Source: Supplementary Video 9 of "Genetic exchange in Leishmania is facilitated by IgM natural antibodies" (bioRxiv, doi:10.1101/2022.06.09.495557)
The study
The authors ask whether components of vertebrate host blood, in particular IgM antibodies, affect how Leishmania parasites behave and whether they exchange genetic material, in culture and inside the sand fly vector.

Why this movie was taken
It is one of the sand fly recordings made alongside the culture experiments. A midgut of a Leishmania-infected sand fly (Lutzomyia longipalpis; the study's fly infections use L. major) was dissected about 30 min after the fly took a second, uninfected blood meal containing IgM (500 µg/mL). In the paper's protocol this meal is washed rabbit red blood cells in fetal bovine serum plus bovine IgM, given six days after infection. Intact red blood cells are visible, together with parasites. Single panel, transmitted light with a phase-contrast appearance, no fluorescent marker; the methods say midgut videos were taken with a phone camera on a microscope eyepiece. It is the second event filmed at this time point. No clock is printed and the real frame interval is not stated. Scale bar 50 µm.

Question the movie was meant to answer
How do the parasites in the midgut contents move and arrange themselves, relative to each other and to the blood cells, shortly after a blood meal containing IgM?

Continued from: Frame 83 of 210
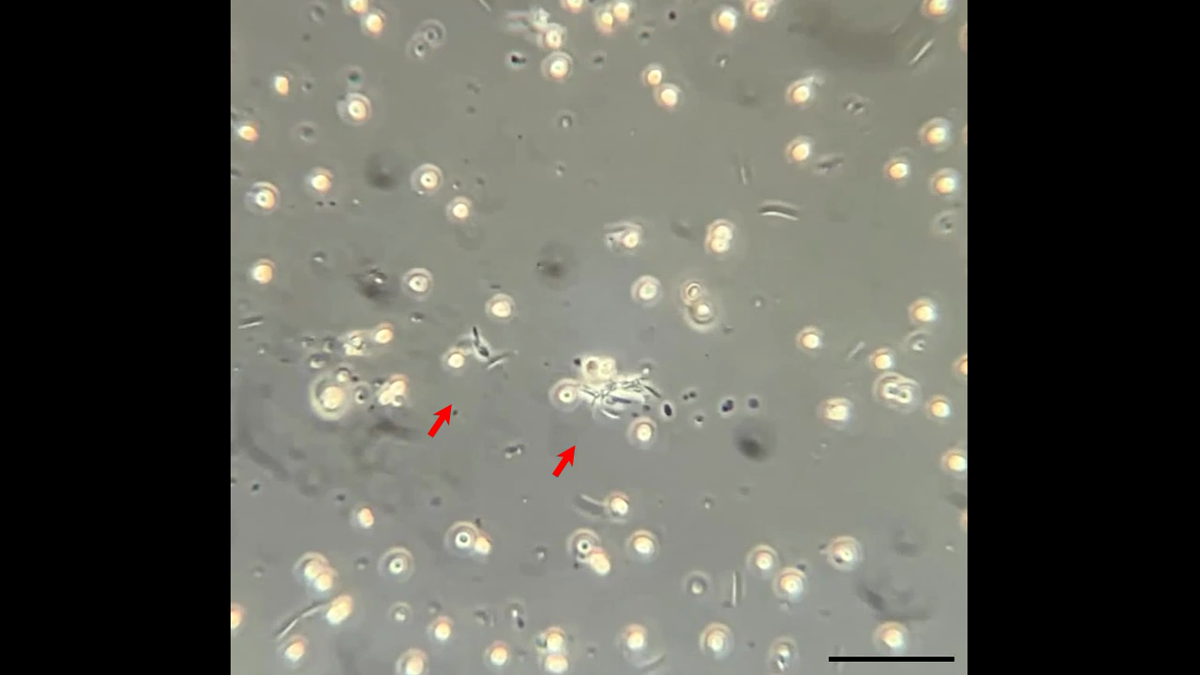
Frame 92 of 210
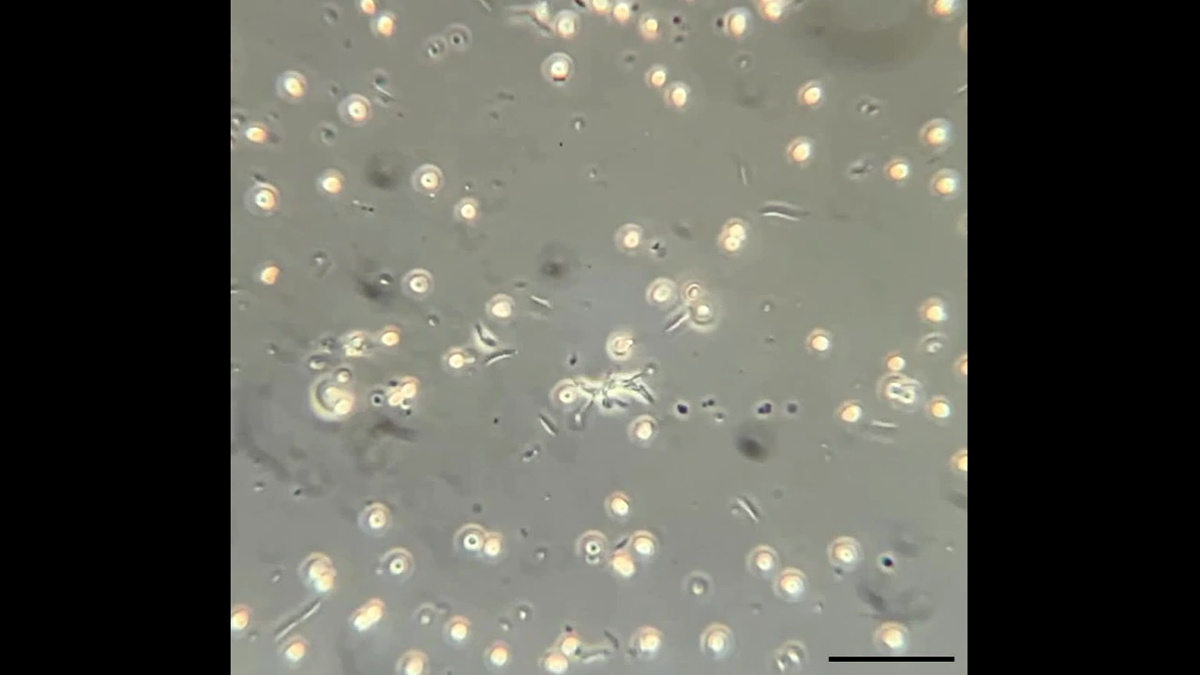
The core exchanges parasites with its surroundings, so it is a dynamic cluster with at least some loosely held cells. A slender body at its lower edge pulls away and ends free, roughly 20 to 25 µm off. Meanwhile another parasite leaves a red cell below and travels about 40 µm to the core. The two pass close together, briefly making a V, so their identities are less certain there. At frame 92 the arrival touches the core with one end while its bright end points outward, but lasting capture is not yet shown. Flagellar propulsion probably drives both moves; IgM could supply weak, renewable bonds, though sticky gut material could too.

The two red cells on the core's upper side slide over each other and come away together, leaving a gap of about 5 µm, while another stays against the end facing the break. The outer group and its neighbouring cell touch and part again, ending slightly apart, which favours repeated contact over stable joining. Another swimmer leaves one red cell and travels nearly 40 µm to a pair.

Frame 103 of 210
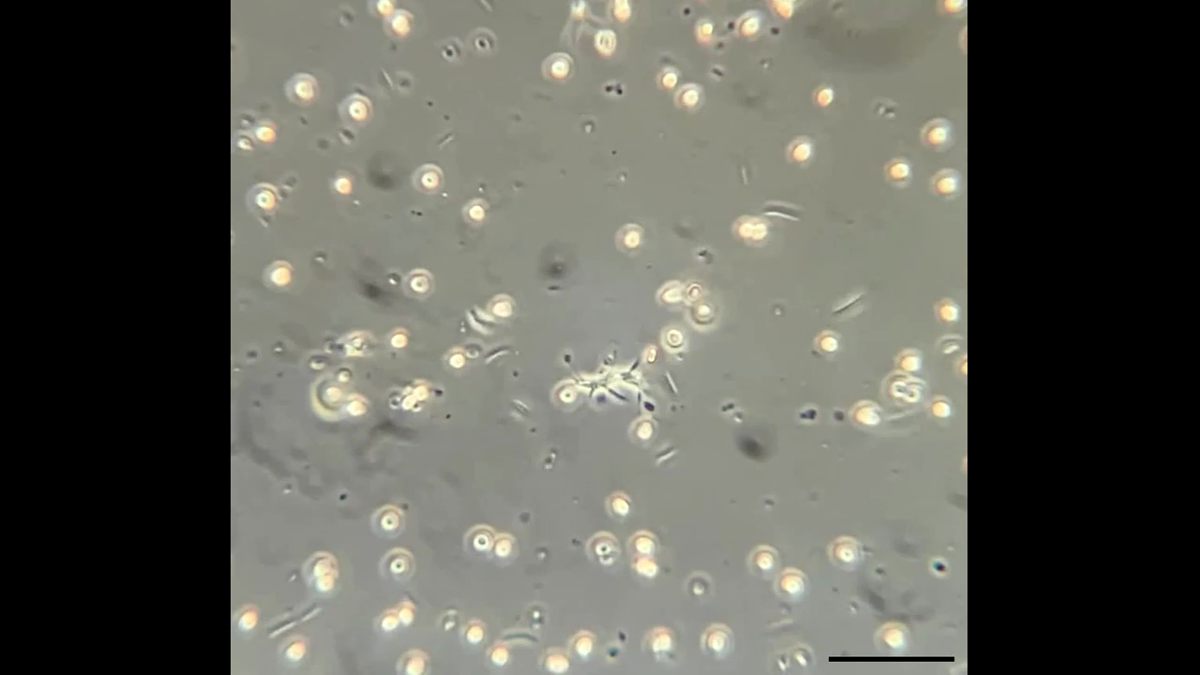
The core keeps its cohesion while free parasites pass around it, so membership looks selective or brief. The cell that broke away turns, briefly end-on, but does not rejoin, finishing about 12 µm farther off. The recent arrival no longer projects from the core's edge: it may have been drawn in or swum off, so recruitment remains unproven.

A swimmer travels roughly 45 µm to the core's upper edge, skirts it without stopping and by frame 103 lies just beyond the far end. As it passes the two stacked red cells that had left the core, they slip apart, and one now sits as a compact bright cell at the core's corner; the swimmer probably knocked them loose. Another swimmer covers nearly 40 µm to the core's vicinity, and a third leaves a red cell group and covers about 70 µm. Flagellar propulsion therefore remains strong in free parasites despite the IgM meal.

The outer group leaves the red cell it had stayed beside. Its slender bodies shift about 10 µm away and end against a different, settled red cell, farther from the neighbouring cell, so its hold on any one red cell is exchangeable while its parasites stay together.

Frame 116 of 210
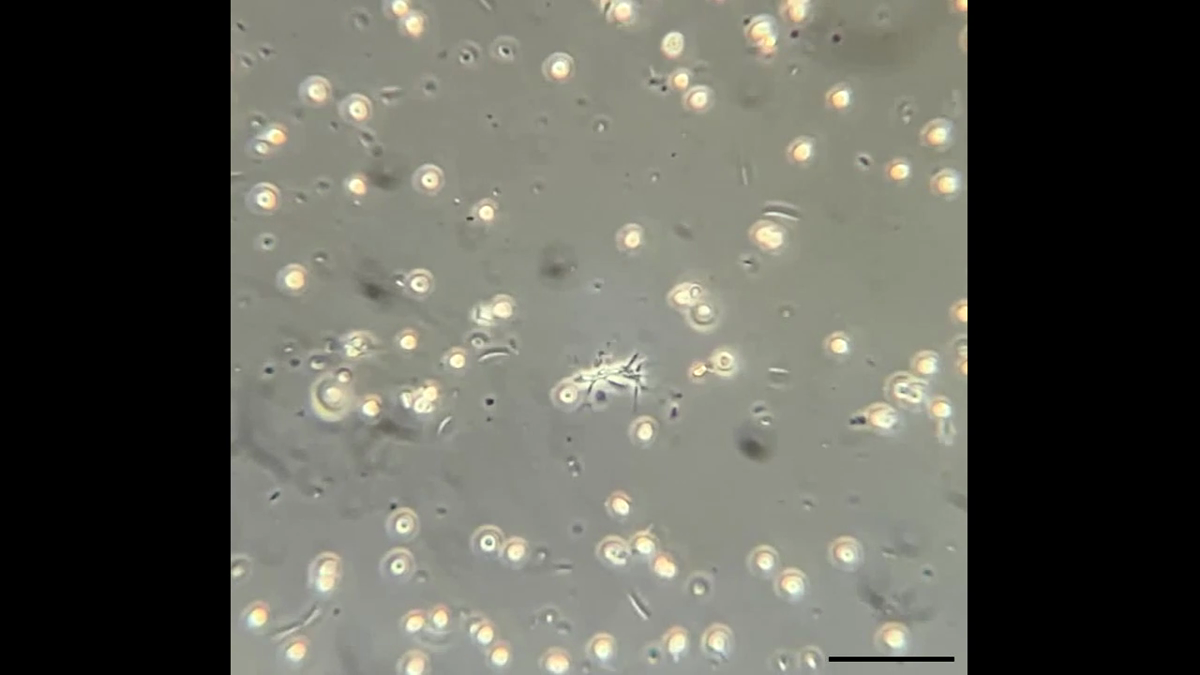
The core keeps its hold on parasites inside it but does not retain its visitor. The slender body that had skirted the core swims straight on from its far end and leaves, so it passed without capture. The core's free end reopens into fine bodies splayed in several directions, so members still reposition around shared contacts.

The outer group extends from the red cell it has newly reached, then folds back against it without joining its neighbour. Cohesion therefore persists in both pieces, consistent with IgM bridging or sticky material.

Free parasites remain vigorous: one swims nearly 70 µm past a red cell without sticking, and another leaves a red cell group and covers roughly 55 µm.

The two red cells that had been stacked beside the core, including the compact one at its corner, move about 20 µm away together at a steady pace, which suggests fluid flow rather than parasite pulling, while the one facing the break stays put. Two slender cells far from the core hardly move, so stillness here does not require clustering.

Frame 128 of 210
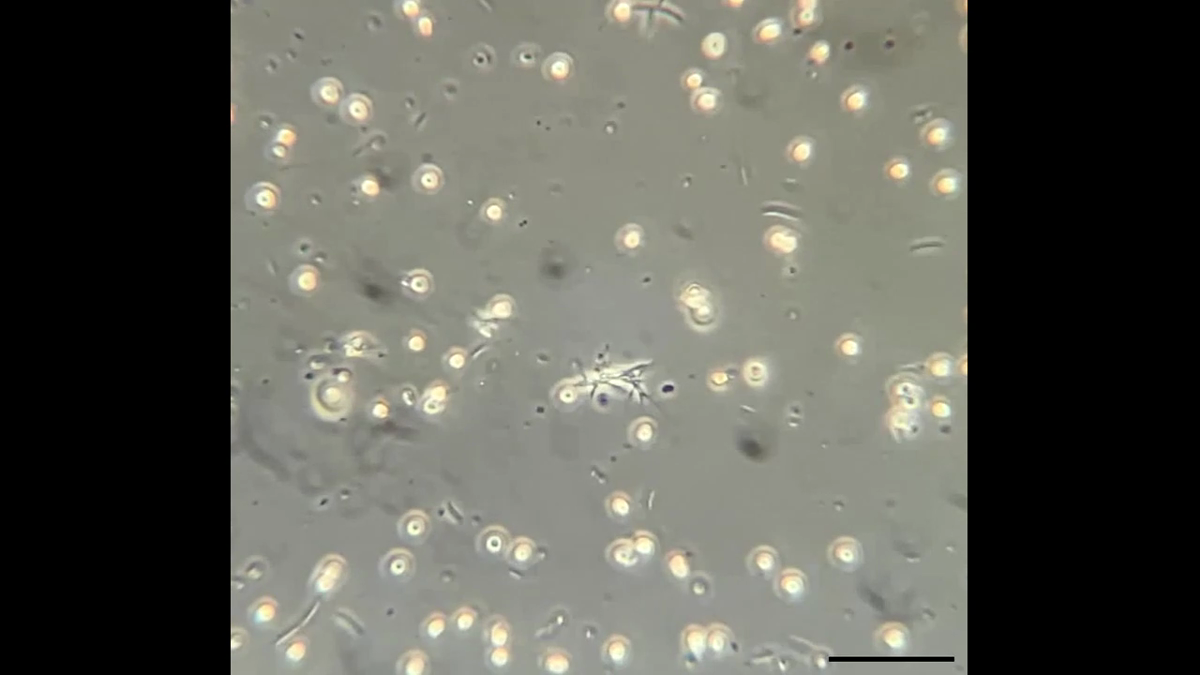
The core persists as a tethered but flexible cluster, with no clear gain or loss of members. Its red cell facing the break stays put, while slender bodies at the opposite end swing from a spread fan into a narrower upper projection and separate lower tips. A compact dark body beyond these tips shifts about 7 µm closer without clearly joining; its identity is uncertain.

The outer group unfolds from its red cell, then shortens against it again. Its neighbour swings up until its end almost meets the group, then swings back to about 5 µm away, so their contacts are still brief and repeated.

One swimmer covers about 35 µm and ends near a red cell without contact. At the upper edge, slender bodies come into view crossing beside a red cell. They are probably the branched group seen earlier at this edge, which had drifted out of view and now lies farther along the direction of flow. The drifting red cell pair near the core spreads apart, favouring flow over a rigid link. Farther away, a red cell slips about 4 µm past a stationary slender cell, so that parasite is not towing it.

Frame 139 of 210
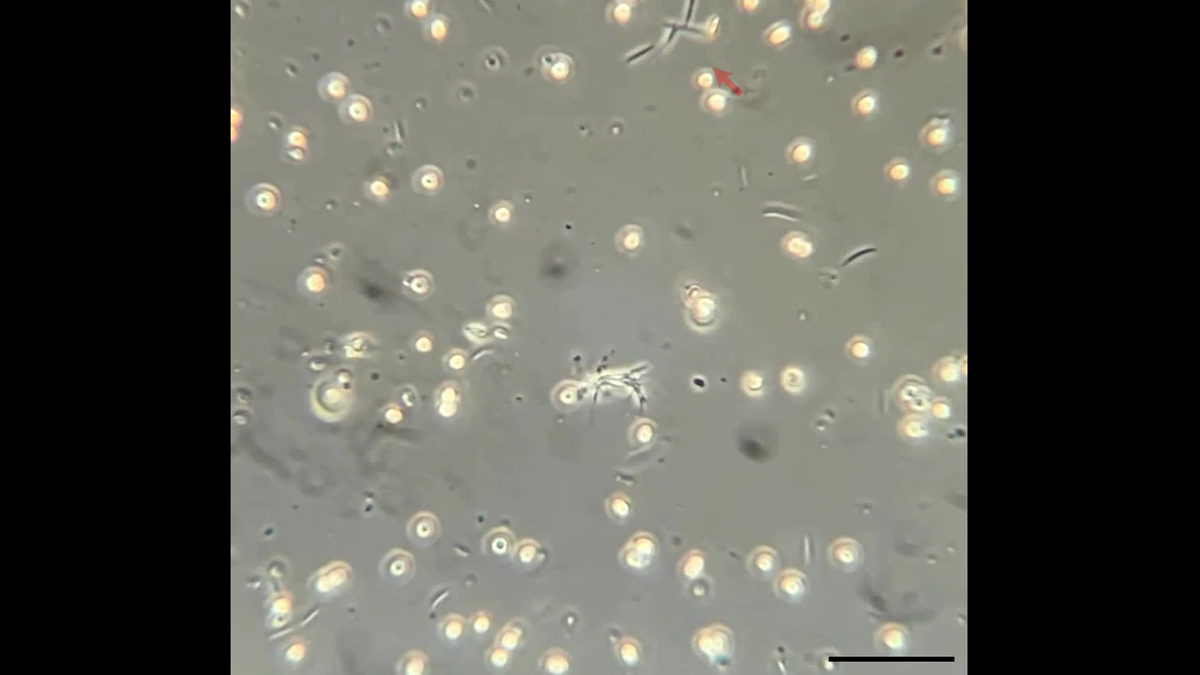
The cluster at the upper edge moves fully into view and proves to be a branched unit rather than a chance overlap. Its slender bodies shift about 12 µm inward together, leaving the settled red cell they had lain beside. Another slender body lines up almost end to end with one branch, though attachment is unclear. A red cell shifts about 7 µm toward the group, against the drift of its neighbours, and ends touching one arm near an author arrow. An unresolved flagellum might be pulling it, or beating could draw it in by stirring fluid. Cohesion during movement fits IgM bridging, but sticky material could do the same.

The core keeps its red cell while its free tips rearrange. A slender body appears beside these tips, then curves around the red cell below; whether it left the core or passed by is unclear. The compact dark body moves about 13 µm away, matching a nearby red cell pair, so its approach was probably not active recruitment.

The outer group swings beneath its red cell without joining its neighbour, while another parasite swims freely for about 27 µm.

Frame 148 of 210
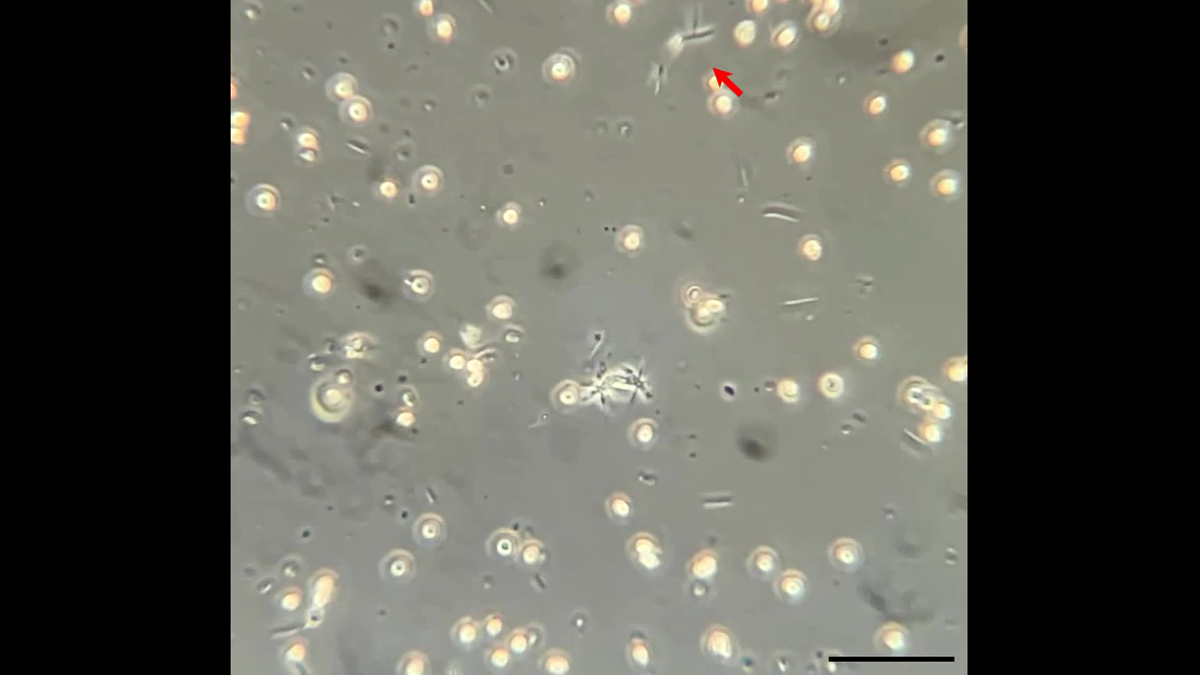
The second cluster holds together but releases its red cell, so its parasite–parasite contacts outlast this parasite–red cell contact, as at the first cluster. The red cell separates steadily, ending about 13 µm from its old position, roughly in the direction its neighbours drift, which weakens the idea of a flagellar tether. The slender body beside one branch swings but keeps its near end close, suggesting a flexible link that remains unproven.

Beside the outer group, two joined red cells suddenly shift about 15 µm late in the interval and pack against a slender cell and another red cell. Nearby red cells do not follow, so a beating parasite probably pulled or pushed them.

The core keeps its red cell while its members splay into a rosette-like tangle, though focus may sharpen this. The slender body curved around the red cell below swims under the core, crosses its near end beside the attached red cell and comes out on the upper side, still moving. It thus passed through the cluster's edge without being caught, so contact alone is not enough for capture. Another free swimmer covers about 40 µm.

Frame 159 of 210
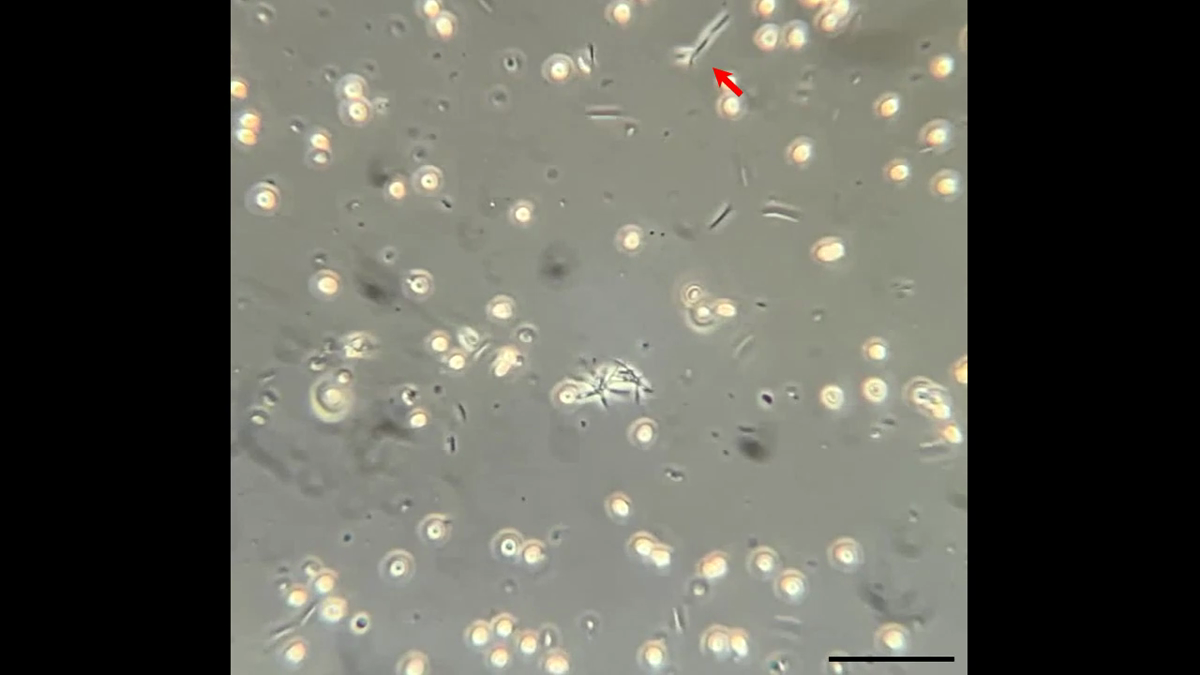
The second cluster loses its possible partner but rearranges without dispersing, so its core bonds are flexible and selective. The neighbouring slender body briefly lines up with a branch, then swims about 25 to 30 µm away. If a link existed it was transient, which weakens my idea of a flexible tether. The remaining bodies swing from an open fork into a nearly aligned, elongated group. Beating around a retained contact could do this; the alignment alone does not show fusion or genetic exchange.

The core stays compact and keeps its red cell. The swimmer that had just crossed its near end leaves the upper side and swims roughly 75 µm, ending short of a nearly stationary parasite. It was a visitor, not a member shed by the core, so brief contact with the cluster neither held it nor visibly slowed it.

Beside the outer group, the two red cells that had packed against a slender cell move about 13 µm off while it stays behind, so that packing was not lasting attachment. Another free parasite swims about 50 µm, so motility persists alongside clustering.

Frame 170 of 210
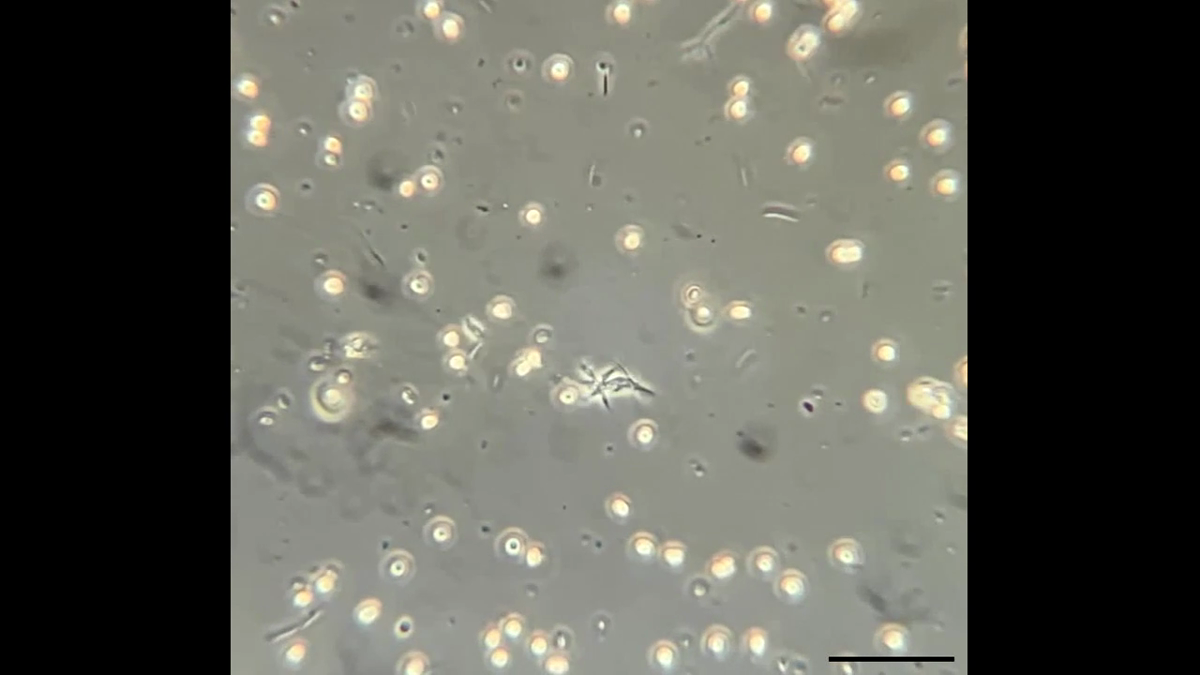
The core keeps its parasites joined while their free ends rearrange. Its compact mass opens into a star of slender bodies, several meeting near its middle and one end reaching away from the attached red cell. Living promastigotes beating around shared contacts would do this; a focus change may contribute. Its red cell stays put, but so do isolated red cells elsewhere while others drift about 4 µm, so settling on a surface could explain this without adhesion.

The parasite last seen leaving the core's upper side passes the nearly stationary parasite, skirts a red cell and swims on, covering roughly 55 µm. Having been near the core did not make it stick to other cells.

Below the red cell nearest the second cluster's inner side, a slender body turns and appears to resolve into two aligned parasites, which finish about 35 µm apart; firm bonding there is unlikely.

The second cluster remains elongated and forked, though it is softer in focus. Selective cohesion persists, its glue still unidentified.

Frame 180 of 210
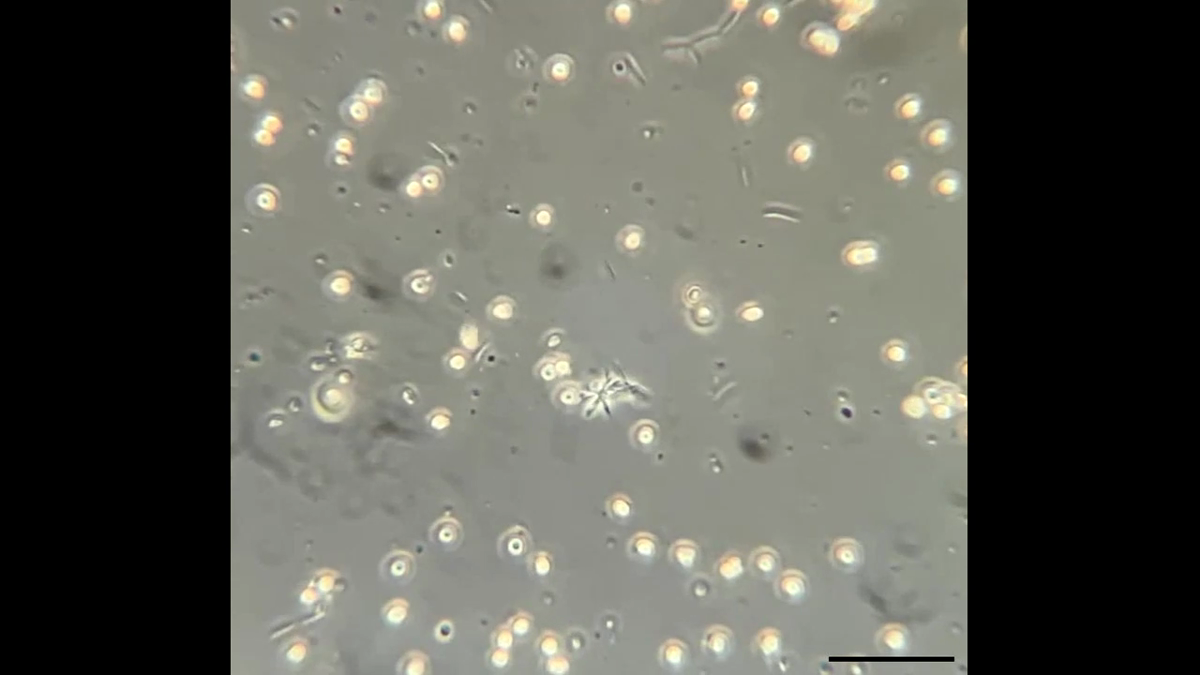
The second cluster stays joined while changing shape, so its contacts work as flexible hinges. Its fork opens into a longer, bent chain with a side branch, and the free end reaches about 7 µm against the drift of nearby red cells. Beating by living parasites would explain that better than flow, although sharper focus exaggerates the extension.

In the core, slender bodies rearrange into a tighter rosette beside the attached red cell, and the long projection at the far end becomes less distinct. A red cell pair moves steadily about 10 µm until it abuts that red cell. Others drift comparably, so delivery by flow is likely and adhesion is unproven.

At the outer group, a nearby slender cell closes in and briefly lies alongside. A slender body then leaves and ends roughly 14 µm away; whether it is the visitor or a former member is unclear. Meanwhile the upper red cell slides about 7 µm across the group. Contacts there remain exchangeable, consistent with weak IgM bridging or sticky material.

